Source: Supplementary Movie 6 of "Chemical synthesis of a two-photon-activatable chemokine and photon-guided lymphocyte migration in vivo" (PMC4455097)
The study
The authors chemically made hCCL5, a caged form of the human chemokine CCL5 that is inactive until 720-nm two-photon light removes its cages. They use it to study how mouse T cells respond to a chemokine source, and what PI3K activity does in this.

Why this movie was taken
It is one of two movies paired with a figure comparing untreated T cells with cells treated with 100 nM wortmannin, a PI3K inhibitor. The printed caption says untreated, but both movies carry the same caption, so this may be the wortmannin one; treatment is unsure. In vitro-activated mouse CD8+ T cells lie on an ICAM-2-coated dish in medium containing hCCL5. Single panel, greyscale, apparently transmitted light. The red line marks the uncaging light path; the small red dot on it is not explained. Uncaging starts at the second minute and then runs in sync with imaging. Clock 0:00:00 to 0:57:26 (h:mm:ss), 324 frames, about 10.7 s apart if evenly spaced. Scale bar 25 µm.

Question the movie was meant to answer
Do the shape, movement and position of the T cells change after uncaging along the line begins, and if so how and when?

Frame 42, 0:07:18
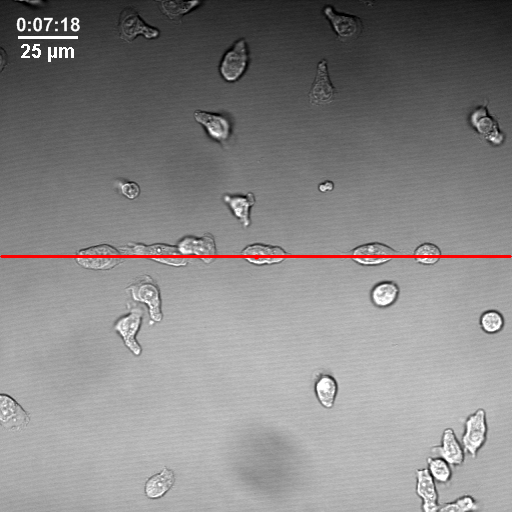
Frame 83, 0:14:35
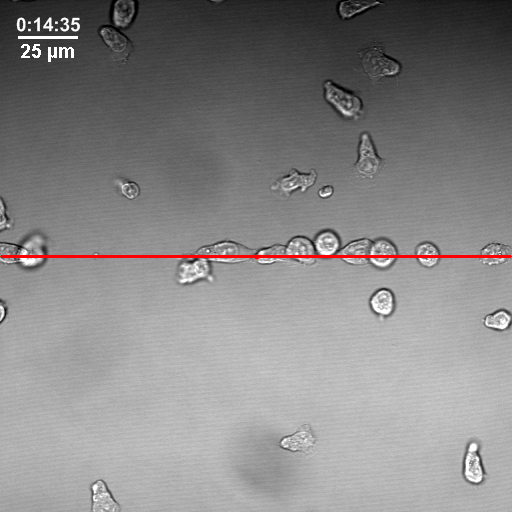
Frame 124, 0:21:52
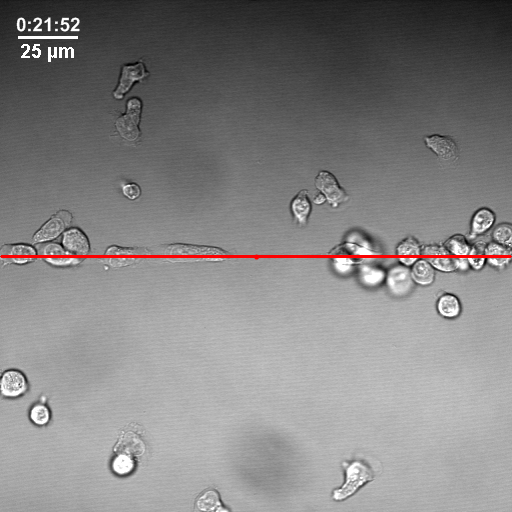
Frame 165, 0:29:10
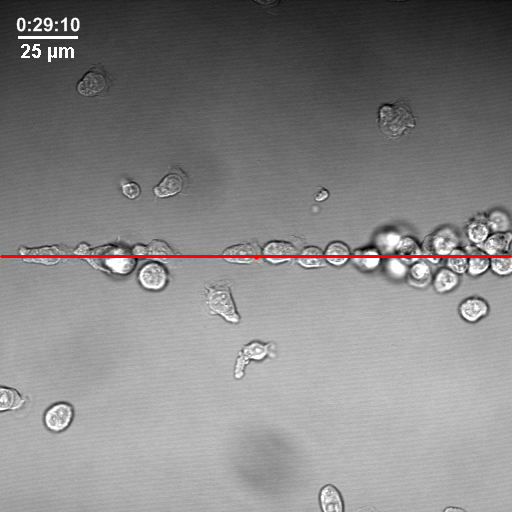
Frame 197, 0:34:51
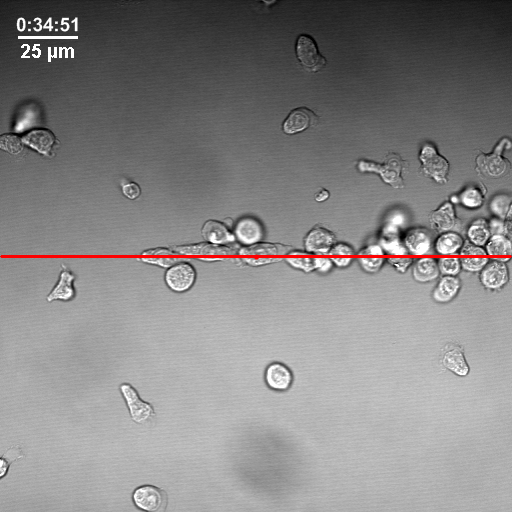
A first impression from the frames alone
Long-range recruitment starts about 10 min later than free diffusion of CCL5 would predict. Seen: cells beside the line respond within tens of seconds of uncaging, but cells beyond 25 µm show no average approach until about 14 min, then about 4 µm/min. One cell turns about 80 µm away and arrives by 20:38. Known: a small protein of about 8 kDa diffusing freely in medium should cover tens of µm in well under a few minutes. Inference: the lag may reflect slow build-up to a receptor threshold, binding or oligomerisation of CCL5 on the dish, slow sensitisation of distant cells, or a relay signal from T cells already gathered on the line.

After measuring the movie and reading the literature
Distant T cells home later, without clear onset
In this one movie, distant T cells that moved far went both ways in the first 12 minutes of chemokine release (9 of 15 inward) and only inward in the next 14 (16 of 16), but a sharp ten-minute delay is not established and its cause was not tested.

Three tests the delay needs could not be run: replicate untreated line movies, an image of active CCL5, and blocking of secondary chemokines. What follows rests on one movie and on automatic track fragments.

Seen. Of fragments starting more than 25 µm from the line and changing distance by at least 15 µm, 9 of 15 moved inward during 2-14 min and 16 of 16 during 14-28 min (p = 0.007). Mean radial velocity was +1.1 [-0.7,+2.9], then +3.9 [+1.1,+6.8] µm/min. This reproduces the first reader's averages and goes against my earlier conclusion that nothing real changed. Cells within 25 µm approached at 2-4 min, so the method finds the visible case.

Other measurements do not support a sharp onset. With the switch time left free, p = 0.35, and cuts from 6 to 19 min do nearly as well. Counting 3-min pieces gives 15 of 24 then 13 of 17 inward, p = 0.58. Approach fades at 28-40 min (9 of 14) and returns (20 of 22). Nor was every far cell idle early: 9 of 36 closed at least 15 µm in 2-14 min, including one from 102 µm that reached the line near 11 min. Six of the nine were first seen near the edge, and one of the others was aimed inward before the laser.

Models. Walkers merely captured by the line give 64-67% inward early, as observed, but 72-82% late, short of 16 of 16 (p = 0.005-0.04). Constant sensing from the start gives 86-94% early, above the 9 of 15 seen (p = 0.012 or less). Neither simple model fits both periods, so late strengthening remains possible. Settings were assumed and the 14-min split came from the same data.

Elsewhere. Fig. 3a shows that this is the untreated movie and its partner the wortmannin one. There, 9 of 10 far movers went inward at 2-14 min and 5 of 7 later, with slow cells: no lag. The heart movie is inconclusive. In dermis the paper reports directed movement in the first 10 min. It gives no in vitro onset by distance; I found none in print.

Untested. Ligand should reach 50-80 µm within a minute by calculation, but its fractional gradient there is shallow, so arrival need not mean turning. Slow build-up, surface binding and relay are neither shown nor excluded. I conclude that far movement became more uniformly inward in this movie, with no resolved onset and no identified cause.

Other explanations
1. Attraction of far cells truly strengthens some 10 min late through slow CCL5 build-up to threshold, surface binding or oligomerisation (about 20%). For: 9 of 15 v 16 of 16; both models misfit. Against: vr scan p = 0.35, 3-min pieces p = 0.58, loss at 28-40 min, and 9 of 10 wortmannin movers inward early (small N, slow cells, vr not different from zero). A calculated continuous line source puts ligand at 50-80 µm within a minute, but the fractional gradient there is shallow (7-9% per 10 µm at 12 min for an assumed D of 130 µm²/s), so arrival of ligand does not fix onset of turning. 
2. Capture and edge inflow alone, no long-range sensing (about 15%). For: early fraction and slow rise fit. Against: 16 of 16. 
3. Relay from gathered T cells (about 5%). For: CTL relay exists with antigen (PMC7669268). Against: approach fades at 28-40 min while the cluster grows. Not tested. 
4. Slow sensitisation or faster cells late (about 5%). Far-cell speed 8.3 v 10.9 µm/min; may be changed cell mix. 
5. Tracking error (about 5%): broken tracks, merging, steps >25 µm/min dropped; debris and near-cell controls behave.

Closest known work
PMC4455097 (source, opened) is nearest: same reagent, accumulation at the line and distance-dependent index in dermis. Left as new: only the in vitro time course of far-cell direction, in one movie. 
PMC7669268 (passages opened): CTL swarming by CCL3/CCL4; long-range T-cell recruitment, but antigen-driven and in tumouroids; no such lag in the passages read. 
PMC10562802 (passages opened): naive T cells in measured CCL21 gradients, index depends on concentration and slope; different cell, ligand and device. 
PMC11216747, PMC4367157 (search abstracts only): CCL5 gradient formation or surface oligomers with heparan sulfate; bear on rival 1. 
No paper found reporting this lag.

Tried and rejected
My first version called the lag not real; the mover count went against that and it is withdrawn. First segmentation lost merged cells and was replaced. Turning test uninformative: outgoing far cells changed by +2.3 before uncaging, +2.9 at 2-14 and +1.6 at 14-28 min, regression to the mean. The window 14-22 min gives p = 0.047, post hoc. vr in 14-28 v 28-40 min falls, p = 0.022. Edge-entering fragments are inward in both periods, +5.2 and +6.1; others -1.2 then +2.3.

